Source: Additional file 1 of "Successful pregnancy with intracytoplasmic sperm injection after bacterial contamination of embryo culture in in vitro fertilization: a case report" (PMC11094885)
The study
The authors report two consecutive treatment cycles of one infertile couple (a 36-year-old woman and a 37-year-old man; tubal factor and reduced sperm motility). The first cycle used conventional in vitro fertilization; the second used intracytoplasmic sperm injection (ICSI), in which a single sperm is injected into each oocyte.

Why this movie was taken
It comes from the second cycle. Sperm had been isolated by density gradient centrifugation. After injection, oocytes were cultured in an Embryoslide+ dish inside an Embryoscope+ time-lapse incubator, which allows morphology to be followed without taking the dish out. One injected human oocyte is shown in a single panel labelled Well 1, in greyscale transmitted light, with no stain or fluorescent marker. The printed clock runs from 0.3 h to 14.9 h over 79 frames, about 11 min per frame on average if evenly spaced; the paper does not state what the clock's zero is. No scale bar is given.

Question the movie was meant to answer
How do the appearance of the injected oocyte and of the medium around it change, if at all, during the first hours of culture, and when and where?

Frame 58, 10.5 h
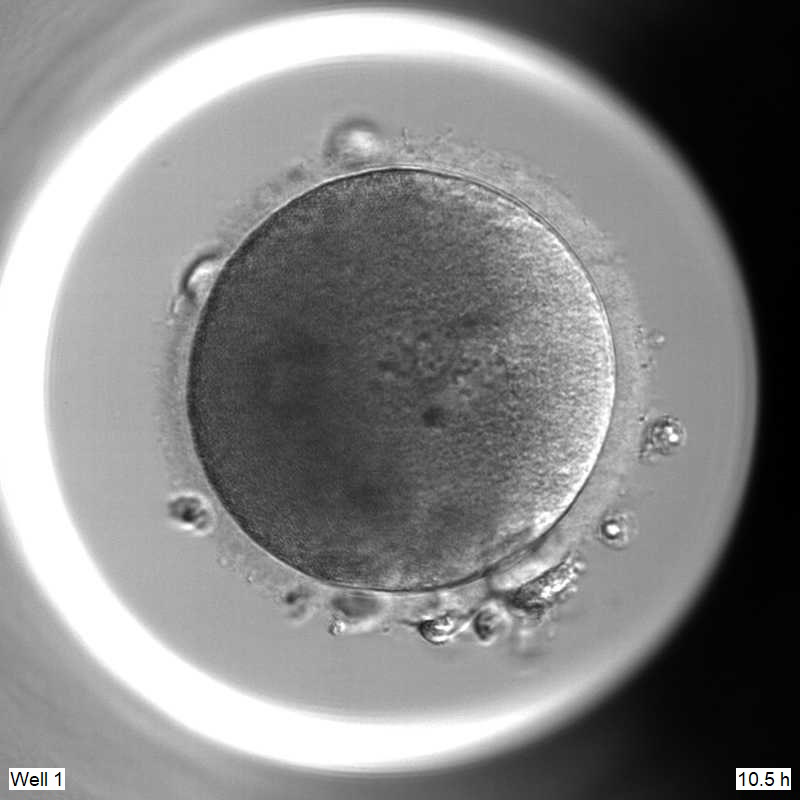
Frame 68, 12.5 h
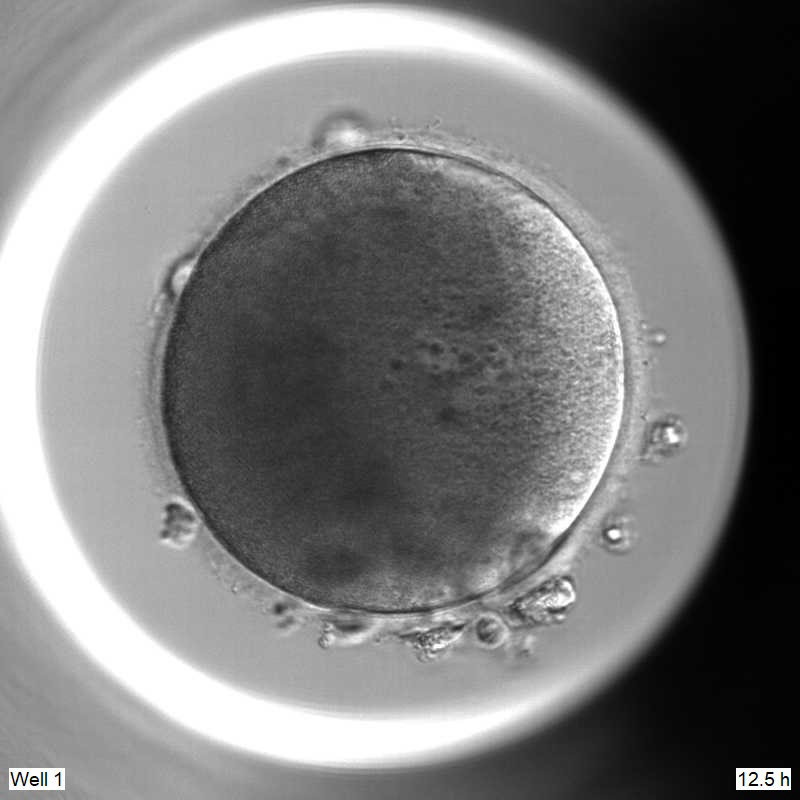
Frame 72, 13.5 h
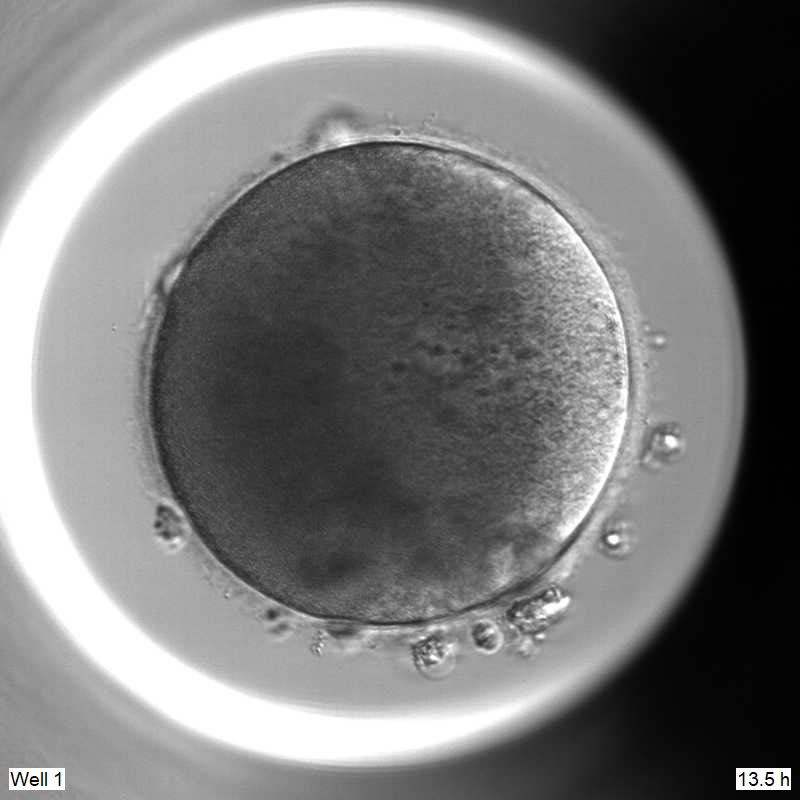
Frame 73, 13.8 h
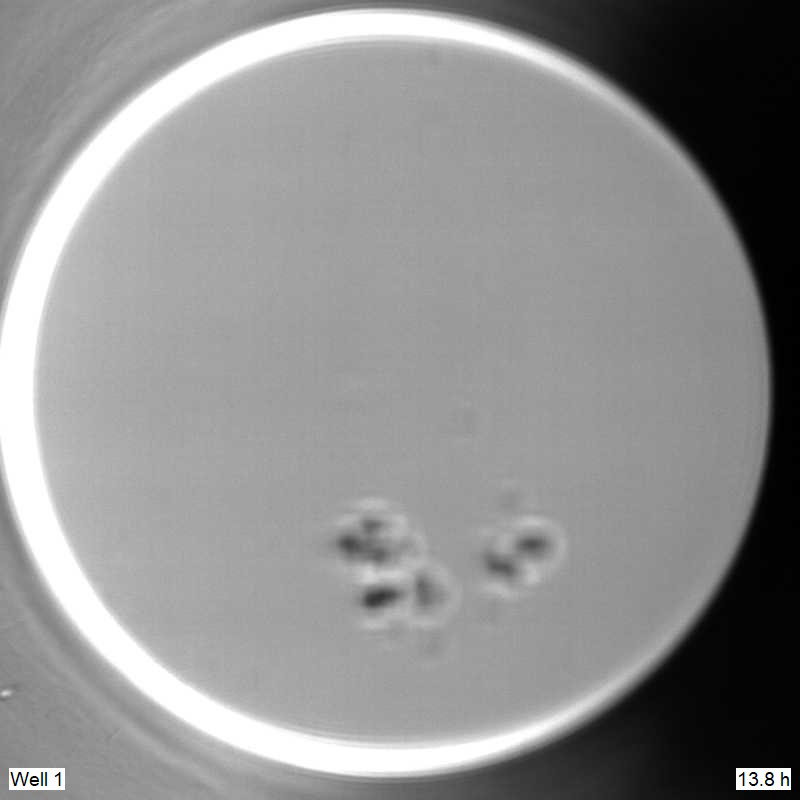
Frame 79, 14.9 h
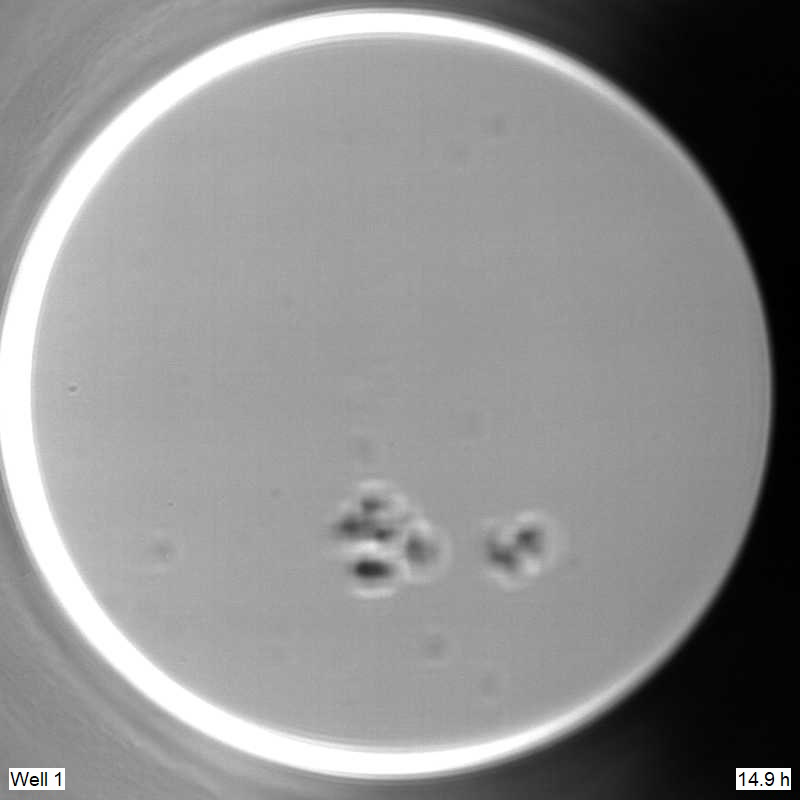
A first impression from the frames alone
A curved density step may outline a surviving oocyte remnant pushed to one side. In the late frames the interior is not a smooth gradient. A dark, finely granular zone ends at a fairly abrupt curved step about a third of the way across, bowing toward the crescent side. Beyond it lies a paler, coarser, roughly rounded region containing the dark inclusion and the smaller bodies. The notes found no oolemma, but this step has the place and curvature expected of the near face of a displaced oocyte wrapped in microbes. This is inference: blurred cumulus cells below the oocyte and uneven illumination could contribute. If correct, the oocyte kept some integrity late, in tension with membrane failure at 6-7 h unless that failure was local.

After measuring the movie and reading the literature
Dark edge in infected egg probably not survivor
In one bacteria-swollen human egg, the dark curved band is a real but blurred brightness change that lags well behind the moving contents, partly sits on a shadow present from the start, and is sharpened by video compression, so it is poor evidence for a surviving egg remnant.

What could not be tested comes first. There is one oocyte, one focal plane and no stain, so no membrane can be shown present or absent late. My first claim, that the step stays fixed, also failed its control.

The infected oocyte begins with a sharp surface. Between about frames 25 and 34 a granular crescent thickens on its left, outside that surface; by frames 38-42 the surface blurs and is lost, pale bodies fade, and the zona swells. The first reader proposed that a curved dark step in frames 58-72 is the near face of a surviving oocyte.

The step is there and survives background division. In frame 58 optical density falls from about 1.0 to 0.65-0.7 over some 70 px. 'Abrupt' is not supported: fitted half-widths are 35-54 px in the middle band and 15-22 in the lower. The upper band does give narrow fits in frames 64-71, but with small amplitude, and in frames 58-65 its largest jump falls exactly on a codec block edge. The late dark zone is visibly blocky, with block-edge jumps doubling relative to other columns over the movie.

Does it move with the inclusions? From frame 50 to 71 it drifts right by 10, 12 and 7 px in three of three bands; shift controls put the true drift near 11, 14 and 7 px. The dark inclusion moves 36 px and the left zona edge 61 px the other way. So it lags, though it is not static, and chained tracking agrees that motion is graded rather than jumping at the step.

The lower limb sits on a blurred shadow already present in frame 2, and a similar step existed there before the fill. Debris remains in the lower part of the empty well, but registration is weak. The upper limb is unsettled: its dark spot appears only around frame 36, and the early pattern as a whole does not predict the frames 57-72 pattern above chance.

The inclusions move as a group to about 62 px right of centre, which allows cohesive residue. Texture cannot identify it, because of compression, nor show life.

The second movie shows a filled sphere and extruded mass without a visible remnant. The source paper, both figures included, does not mention the step; the nearest independent case describes nothing similar. I judge the step an imaging composite at about 65%; survival, about 8%, is unsupported but not excluded.

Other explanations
1) Near face of a displaced surviving oocyte (about 8%). FOR: dark inclusion goes from near the zona centre (409 vs about 409, frame 41) to about 62 px right of it (450 vs 388, frame 72), neighbours move with it, and the step drifts the same way. AGAINST: step drifts only about a fifth to two fifths as far as the inclusion; motion is graded with no clear jump (dense mid +28, dark inclusion +34); sharp oolemma seen to frame 34 is lost by about frames 38-42. A deforming, shrinking or spreading remnant could still move this way, so it is not excluded. 2) Non-living, cohesive cytoplasmic residue displaced right, with the step as its diffuse edge (about 18%). FOR: cohesive inclusions, graded rightward drift. AGAINST: no outline; the fine/coarse texture difference (upper front x 371-387 in most late frames) is no longer safe evidence either way, because the dark zone is visibly block-quantised. 3) Real bacterial density gradient in one continuous mass after left-sided filling: compatible with, and part of, the best explanation. 4) Static illumination alone: rejected, survives background division. Rising texture persistence (0.14-0.2 to 0.6-0.7 on both sides) cannot test survival: it is confounded by focus and codec structure.

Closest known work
PMC11094885 (opened): the source; same oocyte, E. coli dominant in the contaminated medium; no internal step or surviving remnant discussed. Nearest independent: PMC11622401 (opened, text only): one of six wells contaminated after ICSI in an EmbryoScope+, Massilia timonae, seen at 19 h, infected embryo arrested; no zona filling or internal boundary reported. PMC10024385 (opened, passages only): 15 contaminated IVF cycles, outcomes, no internal imaging in those passages. PMC6966866 (not opened, title/abstract only): microbiome of semen and IVF media. What is left as new: only a description of a blurred step in one oocyte; no new biology is established.

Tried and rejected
Static illumination (background division: step persists). Claim that the step is fixed (withdrawn after shift controls). Texture as marker of cytoplasm and texture persistence as sign of life (codec and focus confounds). Whole-pattern early/late correlation (not above null late). Edge sharpness against frame 30 (step 0.011-0.015 vs 0.021-0.031 OD/px): windows may include other structures and blocks, so rough only. Polynomial residual arcs (may be fit artefacts). Middle/lower texture fronts (jump). First inclusion tracks and automatic circles (failed). Empty-well registration (rough).

